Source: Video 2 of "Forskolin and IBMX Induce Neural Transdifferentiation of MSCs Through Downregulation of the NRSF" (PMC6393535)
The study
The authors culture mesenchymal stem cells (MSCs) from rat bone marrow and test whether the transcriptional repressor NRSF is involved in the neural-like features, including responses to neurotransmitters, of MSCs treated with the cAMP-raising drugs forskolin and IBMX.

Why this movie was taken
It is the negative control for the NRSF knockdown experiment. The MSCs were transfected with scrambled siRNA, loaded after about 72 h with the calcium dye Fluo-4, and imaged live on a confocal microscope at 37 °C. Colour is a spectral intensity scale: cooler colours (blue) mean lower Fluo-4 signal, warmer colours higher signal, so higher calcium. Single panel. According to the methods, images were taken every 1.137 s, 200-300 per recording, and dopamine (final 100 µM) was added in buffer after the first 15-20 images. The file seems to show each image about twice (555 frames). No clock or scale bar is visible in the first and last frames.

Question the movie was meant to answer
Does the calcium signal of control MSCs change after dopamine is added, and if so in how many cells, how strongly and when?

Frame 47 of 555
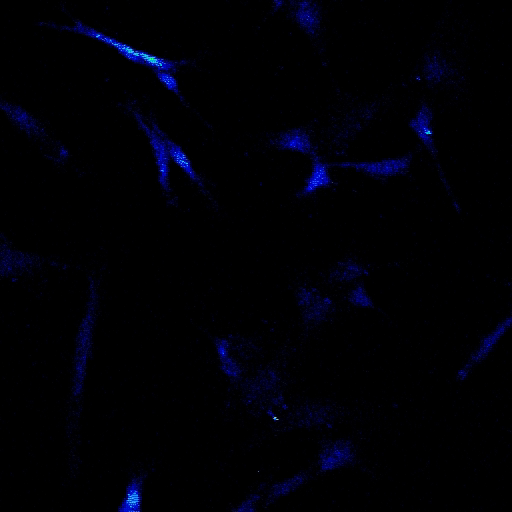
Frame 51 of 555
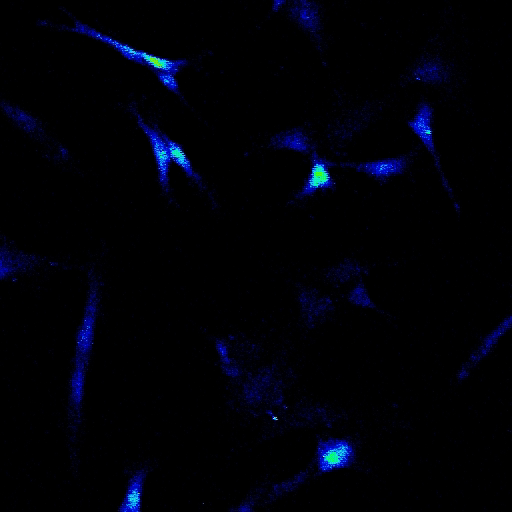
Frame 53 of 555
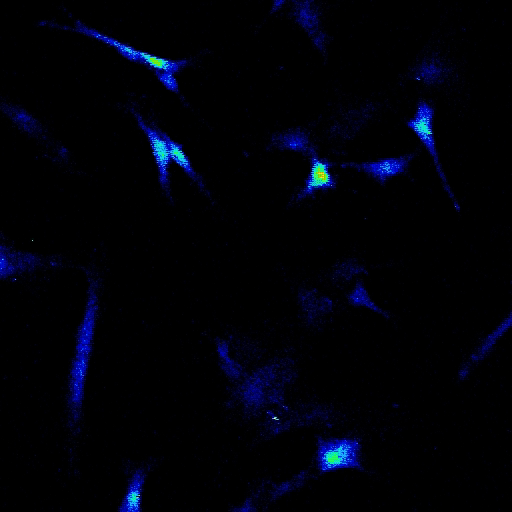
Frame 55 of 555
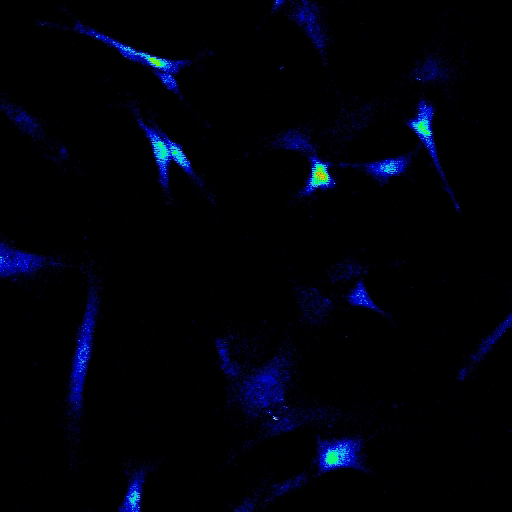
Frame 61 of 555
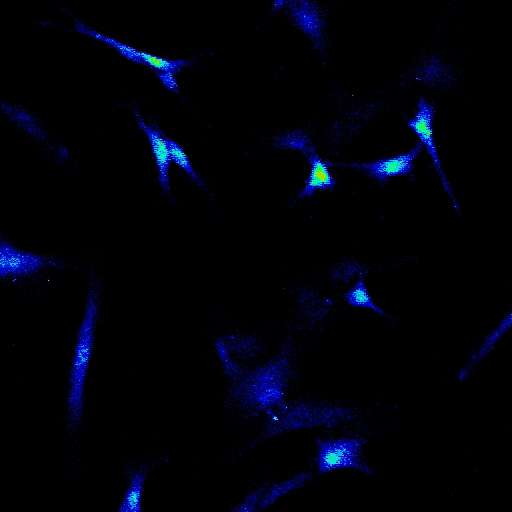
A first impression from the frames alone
Non-responding cells may show an inverse response: signal falls while neighbours rise, then partly recovers. The notes class these three cells as non-responders. The sheets suggest they are not flat. The faint cell is clear in frames 1-32, very weak around frames 53-142, then visible again from about frame 190 and clearer by frame 300. The elongated cell fades over a similar stretch and its bright strip returns by about frames 253-300. The compact cell shows a weaker version. The notes recorded the dip and incomplete recovery, but not this slow mirror-image course. As inference, dopamine could lower resting calcium in a minority of cells, for example through cAMP-driven pumping or reduced influx, which would make it a second response type. Rivals are a focus change after adding buffer that relaxes slowly, masking by signal from neighbours, or display rescaling while other cells are bright.

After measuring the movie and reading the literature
Early dimming is shared, not an inverse response
Two of three cells thought to answer dopamine in reverse dim early, but by the same amount as cells that later flare, and they recover little or not at all, so the movie gives no support for a second response type.

The first reader thought three silent cells answer dopamine backwards, dimming while neighbours flare and then recovering. The test that would settle the cause, a buffer-only recording with a ratiometric dye, does not exist here, and no frame marks the addition. What can be tested goes against a second response type.

Two of the three cells dim early. At frames 46-50 the faint cell is 17% and the elongated cell 19% below baseline. The compact cell does not join them: its far half is unchanged then, and the half touching the flaring neighbour rises. It fades later. Only the faint cell recovers measurably, by about a fifth of the loss over its nucleus, before declining again; the elongated cell's bright strip fades throughout.

The dimming is not peculiar to them. At frames 34-37, 23 of 24 regions lie below baseline, against 13 of 24 in an earlier null window. It is individually clear in 17 of 24, against 0-3 in six pre-dip windows. The decisive comparison is depth at matched frames: three cells that later respond are 19-26% down, at least as much as the two non-responders. A fall common to future responders and non-responders cannot define a response class. It starts near frame 30, before the neighbours' clear rises, so masking and rescaling do not explain it. Background and a fixed speck stay level.

The timing suits buffer arrival, but that link is inferred. All 30 cells of Video 5 fall with glutamate, and all 19 of Video 1 dim during a one-pixel jolt. Videos 3 and 4 show no clear fall, which counts against every addition causing it. The paper plots the glutamate drop in Supplementary Fig. 5B without comment.

The mechanism is untested. The faint cell's nucleus darkens more than its rim, which suggests a plane shift, but flat specks and unchanged sharpness do not support one. Dye loss, or temperature or pH effects on Fluo-4, would also fit. A real field-wide calcium fall is not excluded.

One correction matters more. The main text calls this movie the scrambled control, but the supplement lists Video 2 as the NRSF knockdown, and Fig. 5A shows this field under the knockdown label. Here 21 of 24 regions rise above 20%, about 19 once a speck and a mixed region are removed, against 10 of 19 in Video 1. It is very probably not the negative control.

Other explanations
1. Inverse dopamine response in a minority (cAMP-driven pumping or less influx): 0.03. Against: no extra depth over later responders at matched frames, present with glutamate, little or no return. An added small effect after frame 50, when responders rise, cannot be excluded.
2. Real calcium lowering across the field on addition: 0.10. For: cells fall while specks and background stay flat; ratio 0.72-0.84 at all brightness levels in Video 5. Against: mostly permanent, absent in Videos 3 and 4, and a single-wavelength dye cannot show it.
3. Focus shift that slowly relaxes: slow relaxation is largely rejected, since recovery is small; a lasting plane shift stays within the best explanation, opposed by flat specks.
4. Display rescaling: 0.01. The fall starts before neighbours rise; background and speck do not follow.
5. Bleed from neighbours: fits the compact cell's early rise in its near half, not any fall.
6. Bleaching alone: 0.04. Signal is flat over frames 1-28, then drops abruptly; it may add to the slow late decline.

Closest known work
Nearest: PMC6393535 (source, opened at passages, Figs 5-6 and supplement). Supplementary Fig. 5B plots the same early drop with glutamate, undiscussed. Left as new: only that it is also in this dopamine movie and is field-wide, a measurement caveat.
PMC5072694 (opened at passages): Fluo-4 intensity depends on dye concentration, temperature, pH, ionic strength and pressure; cuvette study, no cells.
PMC2763293 (opened at passages): single-wavelength dyes are not protected against dye concentration, illumination or path-length changes; no dip shown.
PMC4894395 (opened at passages): dopamine inhibits spontaneous calcium transients in rat lactotrophs via D2 receptors; a genuine dopamine-lowered signal, whereas here the fall is shared and occurs with glutamate.
PMC5541742 (abstract only, not opened): drug addition moves cultured neurospheres during calcium imaging.

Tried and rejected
Duplicate or spliced frames: neighbouring frames have independent noise. Lateral drift: <=0.06 px. Display rescaling and laser change: background and speck do not follow. Brightness-bin ratios in the main movie were confounded by cells already rising. Gradient/intensity sharpness barely changed, not decisive. Automated nucleus/ring ratios picked cell edges, discarded. Speck traces in Video 1 too few and noisy. Breakpoint script printed nothing, so a per-cell onset time was not obtained; common onset rests on checks. Region 11 mixed the elongated cell with a responder, so a hand-drawn elongated region was used. Corrected on recheck: the compact cell does not share the early dip, and late loss is not uniform (-4 to -44%). Searches found no inverse dopamine response in MSCs.

